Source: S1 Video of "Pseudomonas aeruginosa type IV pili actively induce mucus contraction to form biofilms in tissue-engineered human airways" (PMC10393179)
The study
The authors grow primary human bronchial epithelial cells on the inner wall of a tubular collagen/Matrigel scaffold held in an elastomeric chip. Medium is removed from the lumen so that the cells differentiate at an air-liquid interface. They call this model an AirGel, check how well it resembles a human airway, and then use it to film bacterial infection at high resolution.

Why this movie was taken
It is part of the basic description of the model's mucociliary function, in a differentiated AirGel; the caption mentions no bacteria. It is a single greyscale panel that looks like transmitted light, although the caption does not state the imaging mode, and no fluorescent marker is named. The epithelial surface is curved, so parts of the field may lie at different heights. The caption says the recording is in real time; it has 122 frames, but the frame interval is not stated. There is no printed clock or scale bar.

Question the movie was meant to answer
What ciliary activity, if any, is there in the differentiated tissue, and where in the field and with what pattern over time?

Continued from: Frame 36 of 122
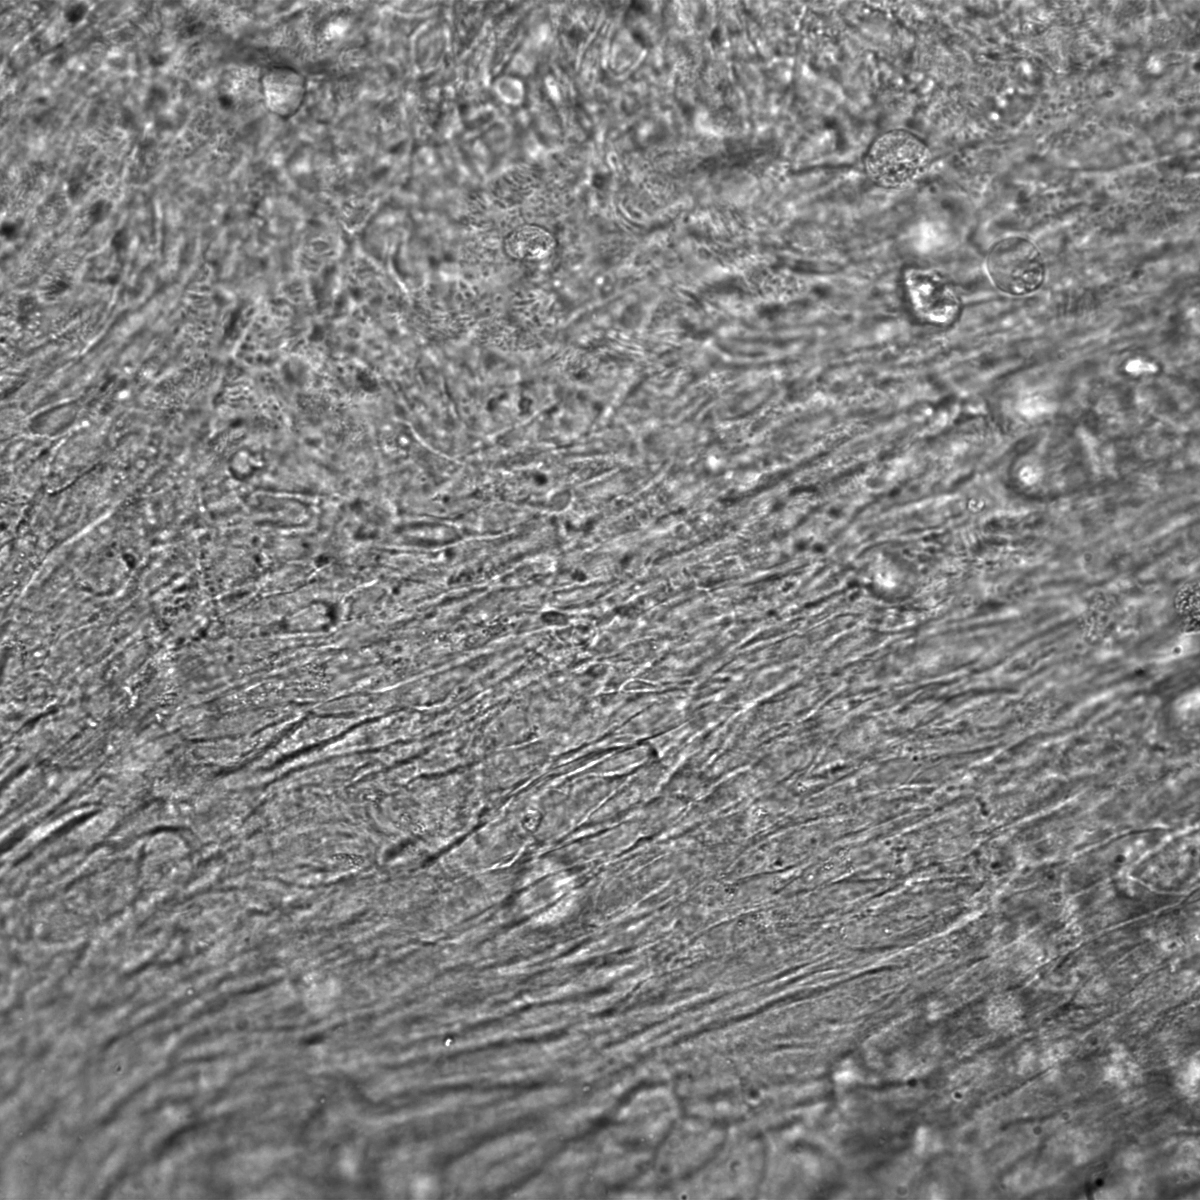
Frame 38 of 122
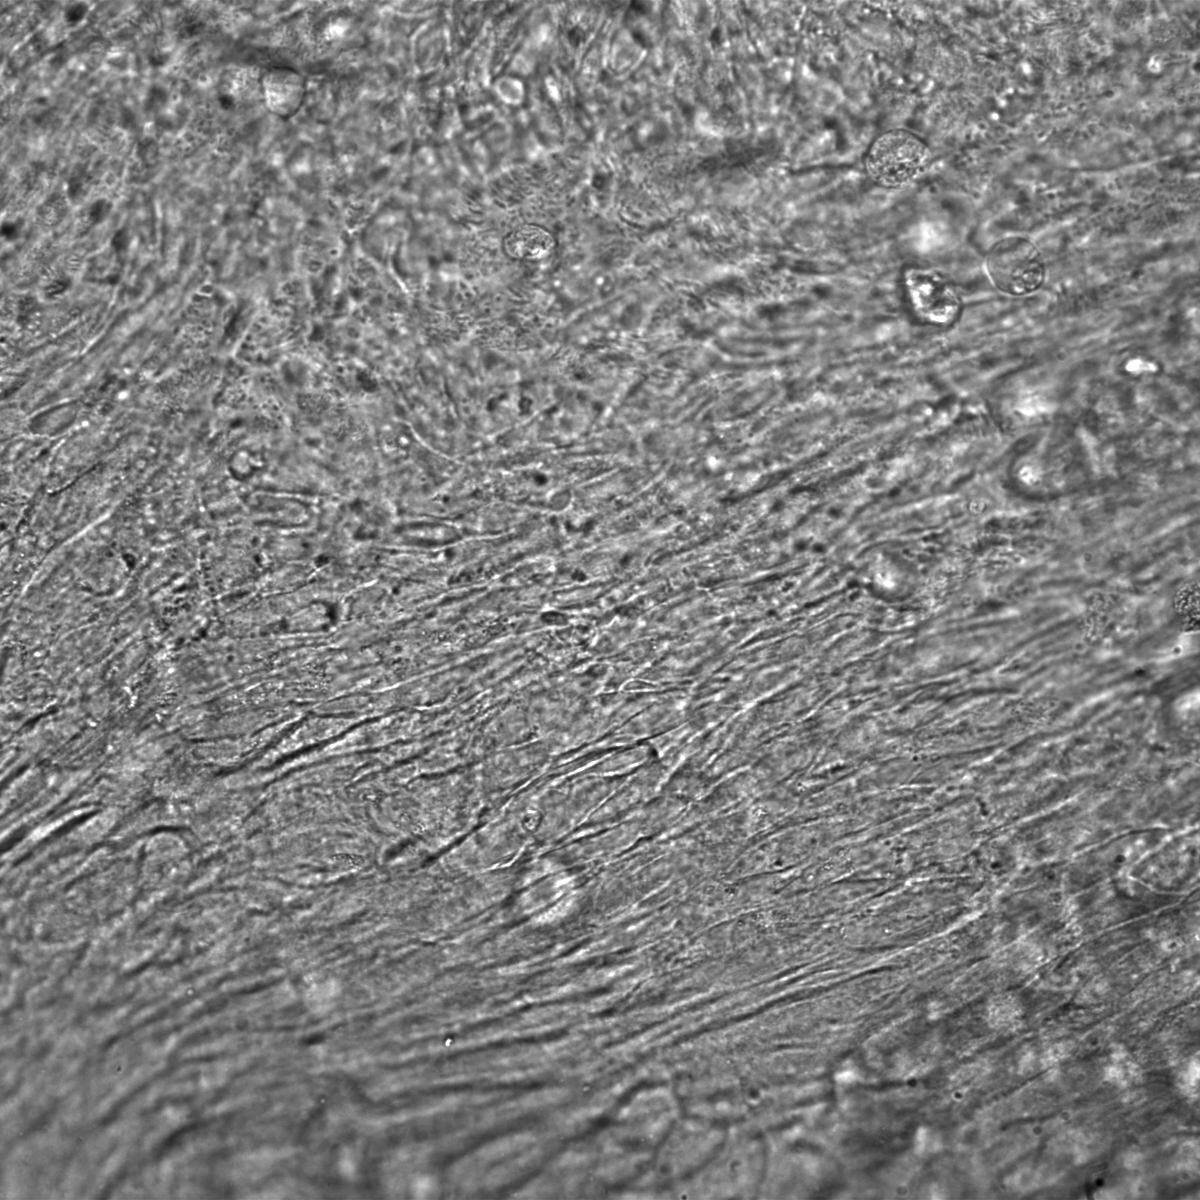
The cilia have moved on by nearly half a beat, so most patches are caught close to the opposite side of their stroke. The row beside the clear round body and the striations right of the midline therefore redraw more than over a single frame, yet the row does not weaken or disappear. No cell is newly recruited or arrested, and no wave is seen crossing the sheet.

The three ciliated strips among the lower left ridges also redraw by about three times the change in the still surface around them. A dark, granular spot that simply stays dark there may be a static apex, but the beating of the neighbouring strips does not depend on it. The ridges stay anchored, and the granule beside the right-hand cilia is partway through its swing. Nothing is carried along the surface, so the work of the cilia appears as rocking, with no net displacement.

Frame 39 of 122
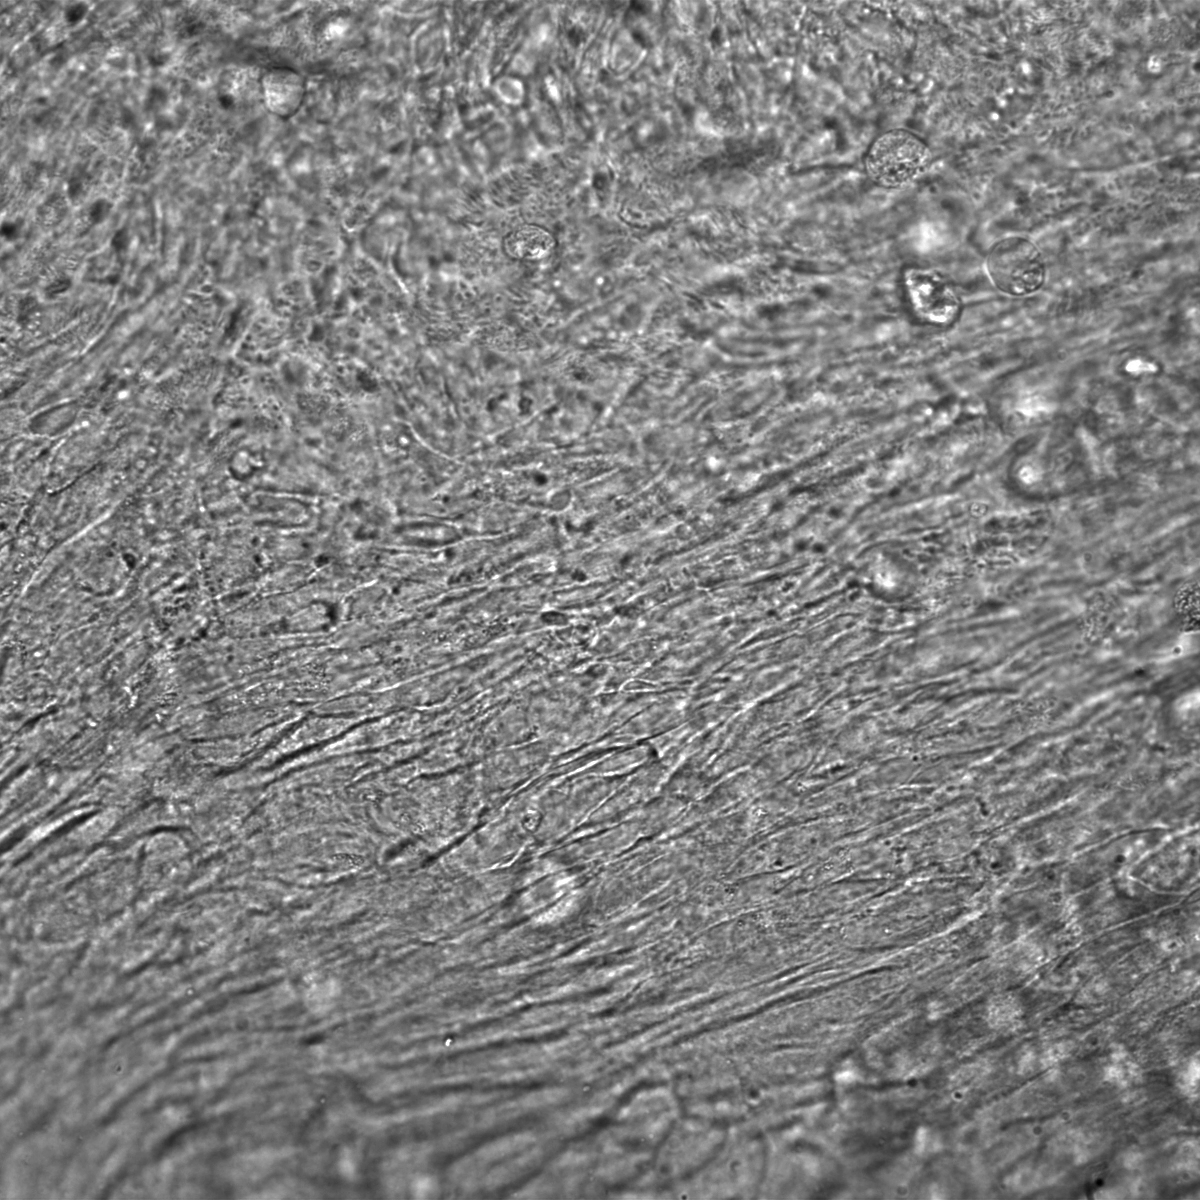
Multiciliated cells keep beating in place, and the right-hand cells among the ridges show how their strokes act on something outside the cell. A small round granule lying beside their striations reaches one end of its swing at frame 39, shifted by part of its own width from frame 38, while the bright rounded bodies and ridges nearby hold still. The striations next to it are present in both frames and change posture, so this is one step of a continuing beat and not the appearance of cilia.

Cilia are equally active in the upper tissue, where the row beside the clear round body and the far left cell also redraw. The strips among the lower left ridges shift too, by a smaller amount that still exceeds the still surface beside them. The curved lines near the dark fold remain fixed. The granule has repeatedly swung back from this position, so its movement is rocking on a tether or in stationary mucus, not transport.

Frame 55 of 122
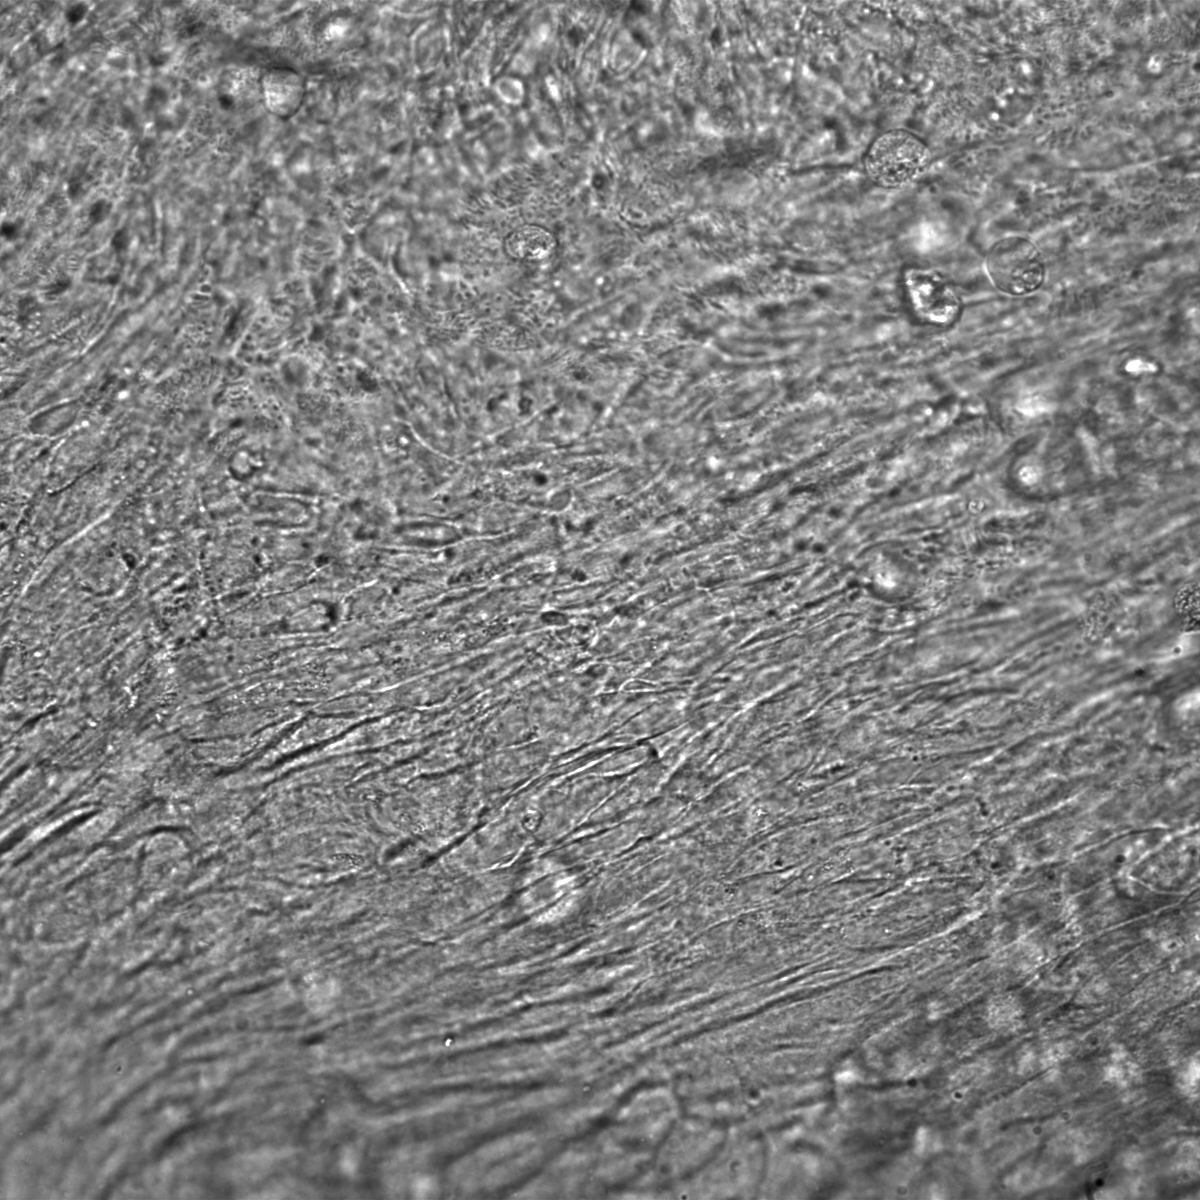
Multiciliated cells beat steadily throughout this interval, completing about three strokes each with no pause seen in any patch. Among the ridged cells on the right, the striated patch keeps its bars at frame 55 and simply shows them in another posture. The granule beside it reaches the same end of its swing at frames 39, 44, 49 and 54, like a marker ticking with the beat. The row in the upper right again repeats in fewer frames than most cells, so the difference in rate between cells is sustained.

The ridged lower left tissue contains both active and still surface. Its narrow ciliated strips repeat about every five, six and four frames, at lower contrast than the upper cells. The curved lines near the dark fold between them keep their shape, as static wrinkles or folds would. Weak signal there may reflect shorter or fewer cilia, or simply poorer focus. The bodies rock without travelling.

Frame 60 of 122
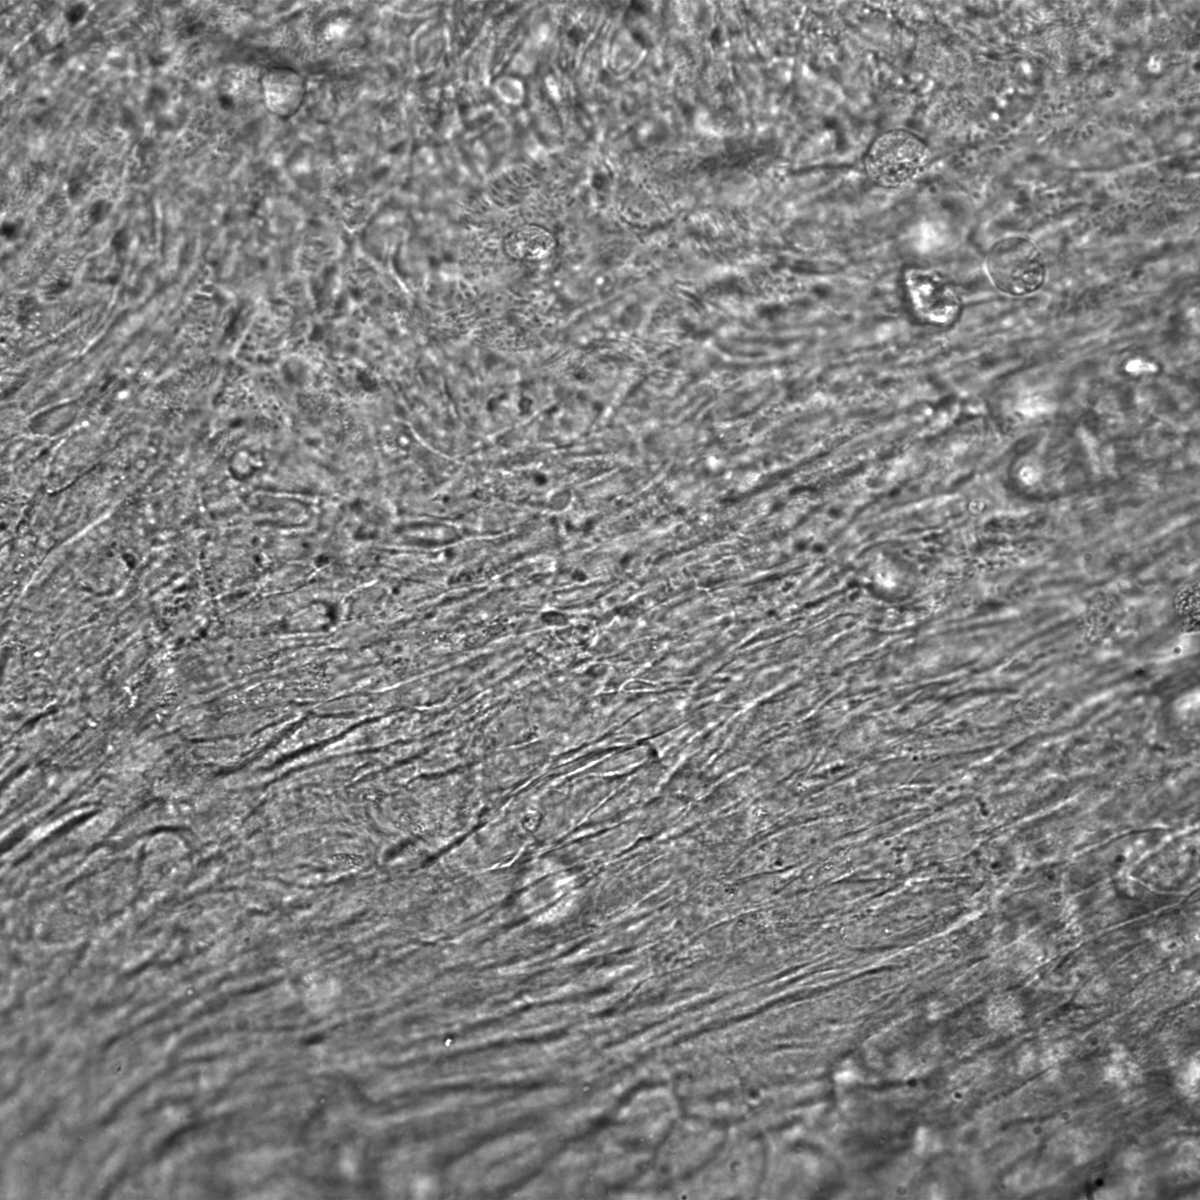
These five frames span almost exactly one beat for a typical cell, so many cilia end close to the posture in which they began. The far left cell and the strips among the lower left ridges look nearly the same at frames 55 and 60, although they went through a full stroke between them. The small change at the end is thus a sign of regular repetition, not of weak or arrested beating. The row beside the clear round body, which beats faster, ends at a different point of its stroke.

The curved lines near the dark fold differ from these strips because they hold their shape through every frame of the interval, including mid-stroke. They are probably static folds or wrinkles lying between ciliated cells. The granule beside the right-hand cilia also completes one swing and returns, and no rounded body has been displaced.

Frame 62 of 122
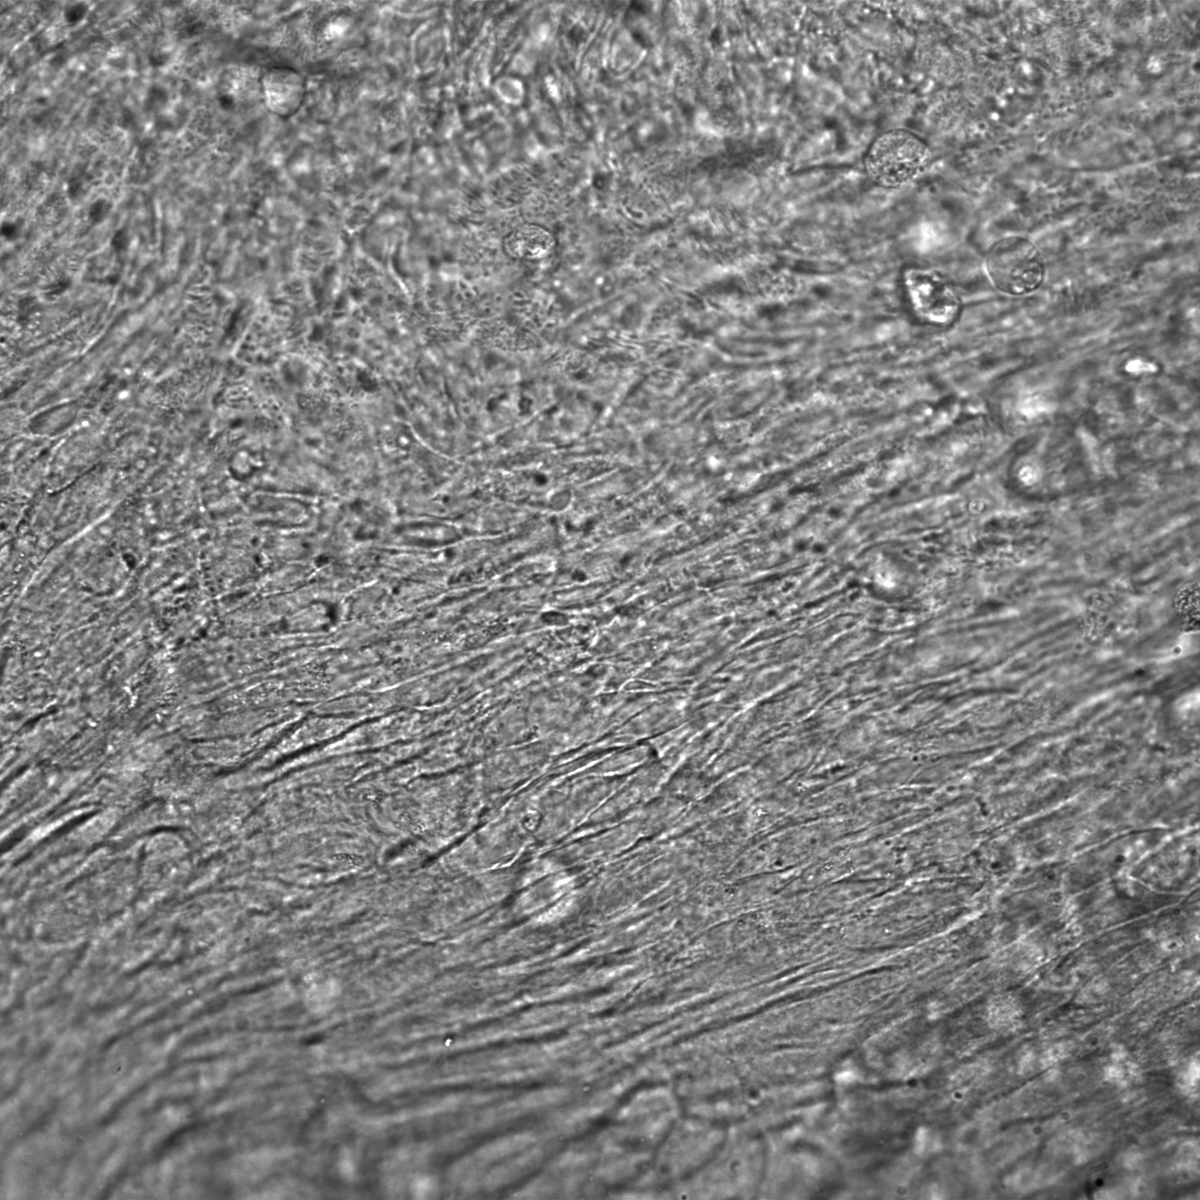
Two frames later most cells are nearly half a beat away from where they were, and the contrast with the previous step is plain. The striations right of the midline, those above the granular body in the upper middle and the far left cell all redraw strongly. The three ciliated strips among the lower left ridges change two to three times as much as they did over the whole beat before, which excludes flicker, since flicker would not depend on the phase of the beat. These ridged cells are therefore ciliated and active.

The curved lines near the dark fold change little, as static folds would. The row beside the clear round body also moves, with its bars in a different posture. The rounded bodies and borders stay in place and the small granule is near the far end of its swing. Cilia are exerting periodic force throughout the field, but nothing is visibly carried over the surface.

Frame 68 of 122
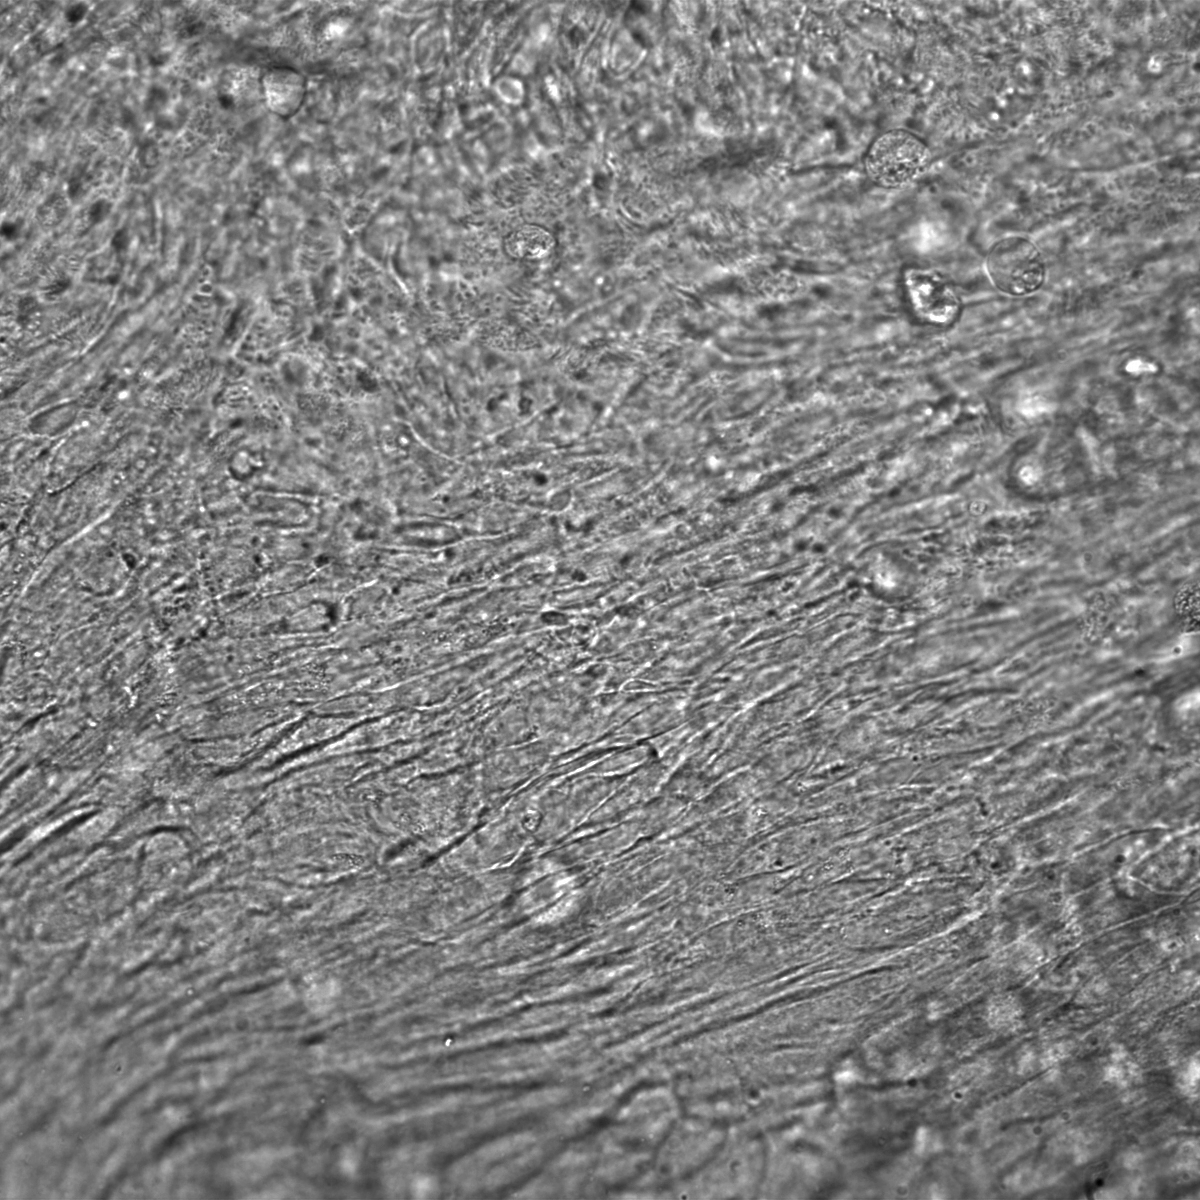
Cells that share this epithelium keep their different rhythms, which the six-frame interval brings out. The lower left strip with a period near six frames is back almost where it started, as is much of the texture above the granular body in the upper middle. A neighbouring strip with a period near four frames, and the fast row beside the clear round body, end at another point of their stroke. Each cell seems to set its own beat rate, so phase between them must slip continuously; any coupling through the fluid is too weak here to force one common rate. No cell is recruited or silenced.

The curved lines near the dark fold remain still. Rounded bodies rock slightly at the beat but do not advance. In healthy airways, mucus moves at tens of micrometres per second or more, so free bodies should shift noticeably within seconds of real-time recording. They are therefore probably attached or held in stationary mucus, and transport of free mucus remains untested.

